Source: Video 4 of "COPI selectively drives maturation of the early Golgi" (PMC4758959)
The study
The authors use the anchor-away method in budding yeast (Saccharomyces cerevisiae) to inactivate the COPI vesicle coat rapidly, and test what COPI does in Golgi traffic. The COPI subunit Sec21 carries a double FRB tag, and the mitochondrial outer membrane protein OM45 carries four FKBP domains; adding rapamycin tethers COPI to mitochondria.

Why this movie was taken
It follows one Golgi structure over time in a cell treated with rapamycin (1 µg/mL) for 10 min before imaging. Green is GFP-Vrg4, an early Golgi marker; red is Sec7-DsRed, a late Golgi marker; yellow is overlap in the projection. Blue is scattered light showing the cell outlines. Single panel, cropped from a larger movie to one budded cell; the fluorescence of all other structures was erased by hand, so their absence is not real. Each frame is an average projection of a deconvolved, bleach-corrected confocal Z-stack, one every 2 s for 15 min at room temperature. The printed clock is min:sec. No scale bar is visible in the frames shown.

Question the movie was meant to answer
How do the early and late Golgi markers in a single structure behave over time when COPI has been anchored away?

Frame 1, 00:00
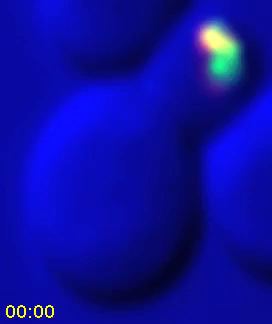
The budding yeast Golgi is not stacked: its cisternae lie scattered in the cytoplasm, and each one matures. In untreated cells, an early cisterna carrying Vrg4, the transmembrane GDP-mannose transporter, loses it over a minute or two and then recruits Sec7, the peripheral Arf-GEF of the late Golgi, so the two markers overlap only briefly. COPI vesicles are thought to return resident proteins such as Vrg4 to younger cisternae, while Sec7 comes and goes from the cytosol. Here rapamycin has had 10 minutes to tether COPI to mitochondria, so the movie asks whether Vrg4 can still leave a structure, and whether Sec7 can still arrive and depart, without that recycling.

The followed structure sits in the bud and already has a mixed identity. Vrg4 runs along its whole length, while Sec7 is concentrated with Vrg4 at the end toward the bud tip; the end nearer the neck is mostly Vrg4, with only faint Sec7 at its edge. This could be one compartment with separate early and late domains, or several cisternae clustered together, probably because COPI loss impairs their sorting or separation. A projection cannot distinguish these, and a normal cisterna in transition could also look mixed for a moment, so persistence is the test.

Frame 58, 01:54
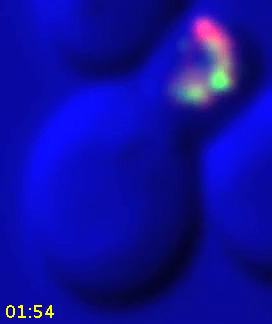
The structure is gaining late Golgi machinery without losing its early Golgi protein: total Sec7 signal roughly doubles between 00:00 and 01:45, while total Vrg4 hardly changes. In a normal cisterna, Sec7 arrival is accompanied by Vrg4 departure, and Vrg4 stays for about a minute and a half [PMC12458367]. Sec7 first builds up at the end toward the bud tip, where it overlaps Vrg4, and from about 01:20 also on the neck side. Recruitment from the cytosol probably drives the rise, though fusion with Sec7-bearing membrane could add to it.

Meanwhile the Vrg4-rich part stretches into a curved arm reaching toward the neck. In the last 18 seconds or so, the tip end becomes mostly Sec7, and Vrg4 concentrates in a bright spot at the bend, with a weaker patch beyond it carrying both markers.

The tip end's loss of Vrg4 resembles local maturation, but Vrg4 remains next to it. Vrg4 could have moved laterally through continuous membrane, perhaps helped by residual COPI or another carrier. Equally, clustered cisternae could have shifted apart; the projection does not show whether these parts are joined. The mixed state has persisted, but not yet clearly beyond a normal transition.

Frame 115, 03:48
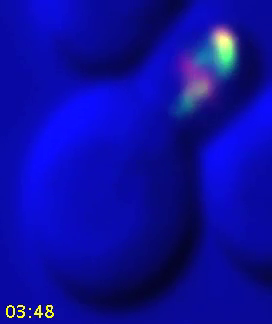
The structure is not completing a one-way switch from early to late Golgi. The tip-side end, mostly Sec7 at 01:54, shows Vrg4 with Sec7 by 02:12, looks more Sec7-rich again around 02:32-02:52, and ends with strong overlap beside a Vrg4-rich base. This weakens the earlier reading of local maturation: Vrg4 had probably shifted within or between adjoining membranes and could return. Homotypic fusion or cisternae crossing in projection could also explain its return.

The neck-side part gains Sec7 between 02:12 and 02:52, as if the late Golgi machinery can still be recruited there, though movement of Sec7-bearing membrane would look similar. Vrg4 is not cleared from that part either; much of it lies in a tail toward the neck, and some still overlaps Sec7.

The two parts stay close together. Nearly four minutes of mixed identity now exceeds a typical marker transition, supporting impaired Vrg4 removal without COPI, with early and late domains still partly segregating.

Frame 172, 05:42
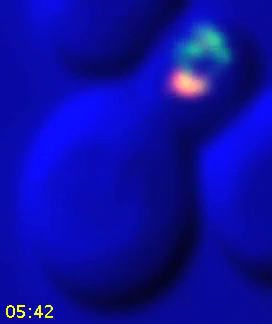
The structure loses all its detectable Sec7 and then regains it, while Vrg4 stays throughout. The fall takes under a minute. By about 04:02 some Sec7 sits in small spots at the edges; the neck-side part has lost nearly all of its Sec7 by 04:08 and the tip end by about 04:26. For the next half minute Sec7 is essentially undetectable, leaving Vrg4 membrane that looks joined as an arc, then a ring. Faint Sec7 reappears at the neck-side edge from about 05:00 and within 20 seconds forms a strong patch over Vrg4. By 05:42 this patch is more Sec7-rich, but Vrg4 remains in it and along the arc toward the tip.

Sec7 can therefore probably still undergo its late Golgi cycle of recruitment from the cytosol and release without COPI, whereas Vrg4, a transmembrane protein, is left behind. The small Sec7 spots may be late membrane breaking off into carriers, as a normal late cisterna would. In the unedited recording no separate Sec7 structure appears elsewhere in the bud as Sec7 disappears, so departure of one large late cisterna is unlikely. The in-place brightening favours recruitment, though fusion with small Sec7-bearing carriers could look similar.

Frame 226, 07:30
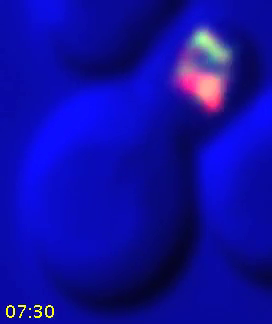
The late Golgi machinery is building up on this structure without displacing Vrg4, so the second Sec7 phase is again not a normal handover. The neck-side Sec7 patch enlarges from about 06:00 and extends along one side of the ring by 06:36-06:54. Known positive feedback, in which Arf1 helps recruit the Sec7 that activates it, could drive this growth, though added Sec7-bearing membrane could too.

Vrg4 overlap in this patch weakens after 06:00, but a mixed core is present again at 06:36 and at 07:30, flanked by Sec7-rich edges. Most of the remaining Vrg4 lies in the tip-side arc, where Sec7 appears patchily from 06:18 and overlaps it more clearly by 07:12-07:30.

The two domains stay apposed around a dim centre for over a minute, which favours a connected, perhaps fenestrated membrane, but a tight cluster of cisternae would look the same. Nearly two and a half minutes after Sec7 returned, Vrg4 has not cleared, consistent with failed COPI recycling.

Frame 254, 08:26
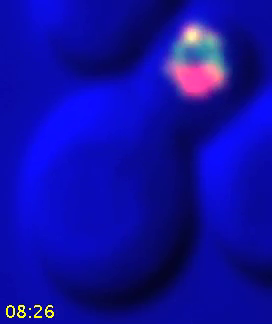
The neck-side domain is becoming more fully late Golgi, but the structure as a whole still keeps its Vrg4. Sec7 in this domain grows a little further, and mixed areas give way to a compact, strongly Sec7-dominated patch with overlap mainly at its edge. Vrg4 within the patch has weakened since 06:40, yet total Vrg4 in the structure has not fallen. This fits Vrg4 segregating into neighbouring membrane, in the arms of the ring, rather than leaving.

Sec7 also stays on the tip-side Vrg4 membrane, where it was already present before 07:30. Its overlap with Vrg4 there changes shape from frame to frame and appears as a smaller mixed spot by 08:26, without a lasting gain or loss. This could be a second recruitment site on the same membrane, or a separate small cisterna pressed against the neck-side one. The two sites now differ in character: one is mostly late, the other still mixed. Sec7 has lasted over three minutes since its return.

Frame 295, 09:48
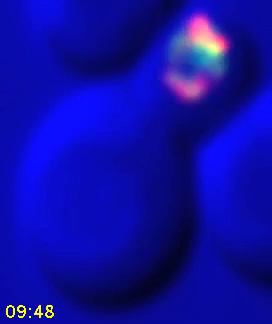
The two domains now go out of step: Sec7 builds up on the tip-side membrane and then falls sharply at the neck side, while Vrg4 stays in the structure. The neck-side domain remains strongly Sec7-rich until about 09:30 and loses most of its Sec7 within the next 20 to 30 seconds. By 09:34 its remaining Sec7-bright core carries almost no Vrg4, so this domain had come close to a normal late identity before it emptied. By 09:48 a weak, partly mixed signal remains there.

At the tip side Sec7 is present throughout apart from momentary dips, and it increases by about half over the interval. By 09:34 it forms a broad mixed patch, and by 09:48 a strong Sec7 domain with Vrg4 along its inner edge. Both domains coexist at 09:34, and total Sec7 drops by more than a third as the neck side empties. The neck-side loss is therefore mostly not a transfer of Sec7 to the tip side, and simple rotation does not explain it. Release into the cytosol is the likelier route, perhaps with carriers removing some late membrane.

Total Vrg4 dips only slightly, so local clearance from one domain is not clearance from the structure. This supports asynchronous Sec7 cycling, either on connected membrane or in clustered cisternae.

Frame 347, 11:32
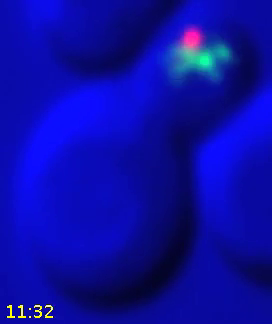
The structure is emptying of Sec7 for a second time while Vrg4 stays, so it is going back to a mainly early identity that one-way maturation would not produce. The neck side leads but does not empty at once: its Sec7 breaks into small patches by 10:06, then persists for more than a minute as a faint bar or spot that flickers in and out of view. Sec7 is still visible there at 11:06-11:30 and is gone only by 11:32. The remnant is often almost free of Vrg4 and sometimes weakly mixed, so it may be late membrane segregated from Vrg4 or a small late fragment docked beside it.

The tip-side domain stays broad and mixed until about 10:35, declines slowly, then loses most of its Sec7 after about 11:20. By 11:32 it is a compact, almost purely Sec7 spot beside branched Vrg4 membrane. The two domains thus begin to decline about a minute apart but finish together, as if one shared signal ended the phase.

Sec7 is probably being released into the cytosol as Arf1 activation wanes, with late carriers perhaps removing some membrane. Either way, Sec7 departure and sorting from Vrg4 seem possible with COPI anchored away, while total Vrg4 is reduced only modestly.

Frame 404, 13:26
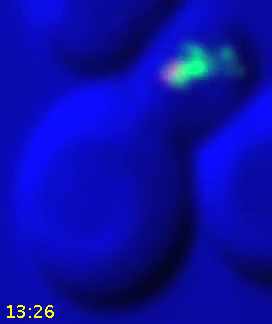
The structure comes close to losing its Sec7 a second time, but a small remnant stays on the Vrg4 membrane and then begins to grow, with Vrg4 present throughout. The compact Sec7 spot of 11:32 shrinks to a faint cap by about 11:45, and total Sec7 falls to less than a tenth of its level at 09:00. The cap flickers at the limit of detection until about 12:38, vanishing at 12:10, 12:16 and 12:36-12:38 but returning within seconds at the same edge. This is less complete than the half-minute absence after 04:26.

Because the cap dims while touching the Vrg4 membrane, and the unedited recording shows no other Sec7 structure in the bud, release of Sec7 into the cytosol now looks likelier than a late cisterna separating. Small carriers too faint to see could still take some.

From about 12:40 Sec7 rises again on the same cap, is clear by 12:48 with a mixed zone where it meets Vrg4, then stays weak to 13:26. A Sec7 remnant could seed renewed recruitment through the known Arf1 feedback, although a small Sec7-bearing cisterna docking there would look similar. This phase is much weaker and more confined than the second so far.

Vrg4 gathers into a bright main body with a variable, weaker patch on the far side, so it is redistributed rather than cleared.

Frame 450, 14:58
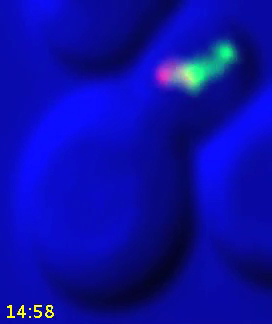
The third Sec7 phase strengthens, and the structure reaches the end of the movie still carrying both Golgi identities. Sec7 roughly doubles between 13:26 and about 14:40 on the same end of the structure, where it repeatedly overlaps Vrg4, and it remains there at 14:58. Even at its highest it reaches only about a third of the second phase's peak. Total Vrg4 stays much the same, so late machinery is again added to membrane that keeps its early marker.

The amount of overlap swings between neighbouring frames: it is small at 14:28, broad again 2 seconds later, and narrow at 14:58. Such quick swings probably reflect domains shifting or turning in projection rather than recruitment and release. A small Sec7 spot beside the Vrg4 arm at 14:42 lasts a single frame, so it is no evidence for a second recruitment site.

Vrg4 concentrates into a main body and a brighter spot at the far end, linked by weaker signal, so it moves locally but is not cleared. Overall, Sec7 comes and goes on Vrg4 membrane that persists for 15 minutes, nearly ten times the normal residence of Vrg4 in a cisterna of about 94 seconds [PMC12458367]. This fits COPI being needed to recycle Vrg4. Connected membrane and clustered cisternae remain indistinguishable.

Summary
Yeast Golgi cisternae normally mature: the transmembrane early protein Vrg4 leaves after about 94 seconds [PMC12458367], while the Arf-GEF Sec7 is recruited from the cytosol and later released. COPI vesicles are thought to recycle Vrg4 to younger cisternae. Here COPI had been tethered to mitochondria, and one Golgi structure in the bud never completed that handover. At 00:00 it carried both markers, overlapping at the end toward the bud tip. Sec7 doubled by about 01:45, then the markers shifted between partly separate domains until about 03:40. Sec7 was undetectable from about 04:28, returned from 05:00, and by 08:26 formed a strong neck-side domain on a ring that still held Vrg4. Total Sec7 peaked near 09:00. The neck side lost most of its Sec7 around 09:30-09:50, the tip side mainly after 11:20, and remnants lasted at the neck side until about 11:30. From 11:45 to 12:38 only a faint, flickering Sec7 cap remained. A weaker third phase grew from 12:40 and continued at 14:58. Vrg4 moved around within the structure, but its total changed little. Sec7 probably cycles on and off membrane from which Vrg4 cannot be cleared.

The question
The movie answers the question for this structure. The early marker persists for 15 minutes, while the late marker disappears once for half a minute (04:28 to 05:00), falls a second time to less than a tenth of its peak (11:45 to 12:38), and recovers both times. The markers overlap at 00:00, 03:48 and 14:58, but are largely segregated at 08:26 and 11:32, so the structure is a changing hybrid rather than a uniform mixture. This fits COPI being needed to remove Vrg4 but not for Sec7 exchange. Bleaching does not explain the Sec7 losses, because Sec7 in the whole unedited field stays nearly level. That recording also shows no separate Sec7 structure elsewhere in the bud as Sec7 disappears. A second structure in it behaves similarly: it loses Sec7 from about 04:10 to 06:20 and then regains it, keeping Vrg4 throughout. The movie cannot show whether the structure is one compartment or clustered cisternae, or exclude small carriers joining or leaving, and it has no untreated control.

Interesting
1. Sec7 domains within the structure go out of step: most neck-side Sec7 is lost by 09:50 while the tip side stays Sec7-rich for over a minute longer. Arf activation may be controlled locally, or separate cisternae may be clustered. The asynchrony is fairly certain, its cause is not. Photobleaching Vrg4 in one domain, or correlative electron tomography, would test continuity.

2. Vrg4 and Sec7 still segregate strongly, as in the neck-side domain at 09:34 and the Sec7 spot at 11:32. Membrane domains might sort without COPI, perhaps through lipid differences or clathrin adaptors, or residual COPI might act. Early and late markers also segregate within normal maturing cisternae [PMC5047698], so this sorting need not be a result of COPI loss. I am moderately sure of the segregation and unsure of the mechanism. Super-resolution imaging, with adaptors also anchored away, would help.

3. The way COPI is removed may matter. When COPI subunits were degraded instead of anchored, cisternae with both early and late markers kept both signals and did not lose and regain them [PMC5047698]. Anchored COPI might retain some activity that permits Sec7 cycling. My confidence is low. Imaging the same two markers under both methods would test it.

4. The second Sec7 phase lasts more than six and a half minutes, apparently longer than the few minutes of a usual Sec7 compartment [PMC6703704]. Release may be slowed, or staggered domains may overlap. My confidence is low from one structure. Sec7 residence times should be compared in many treated and untreated cells, alongside Arf1 and a transmembrane late protein to see whether membrane leaves with Sec7.

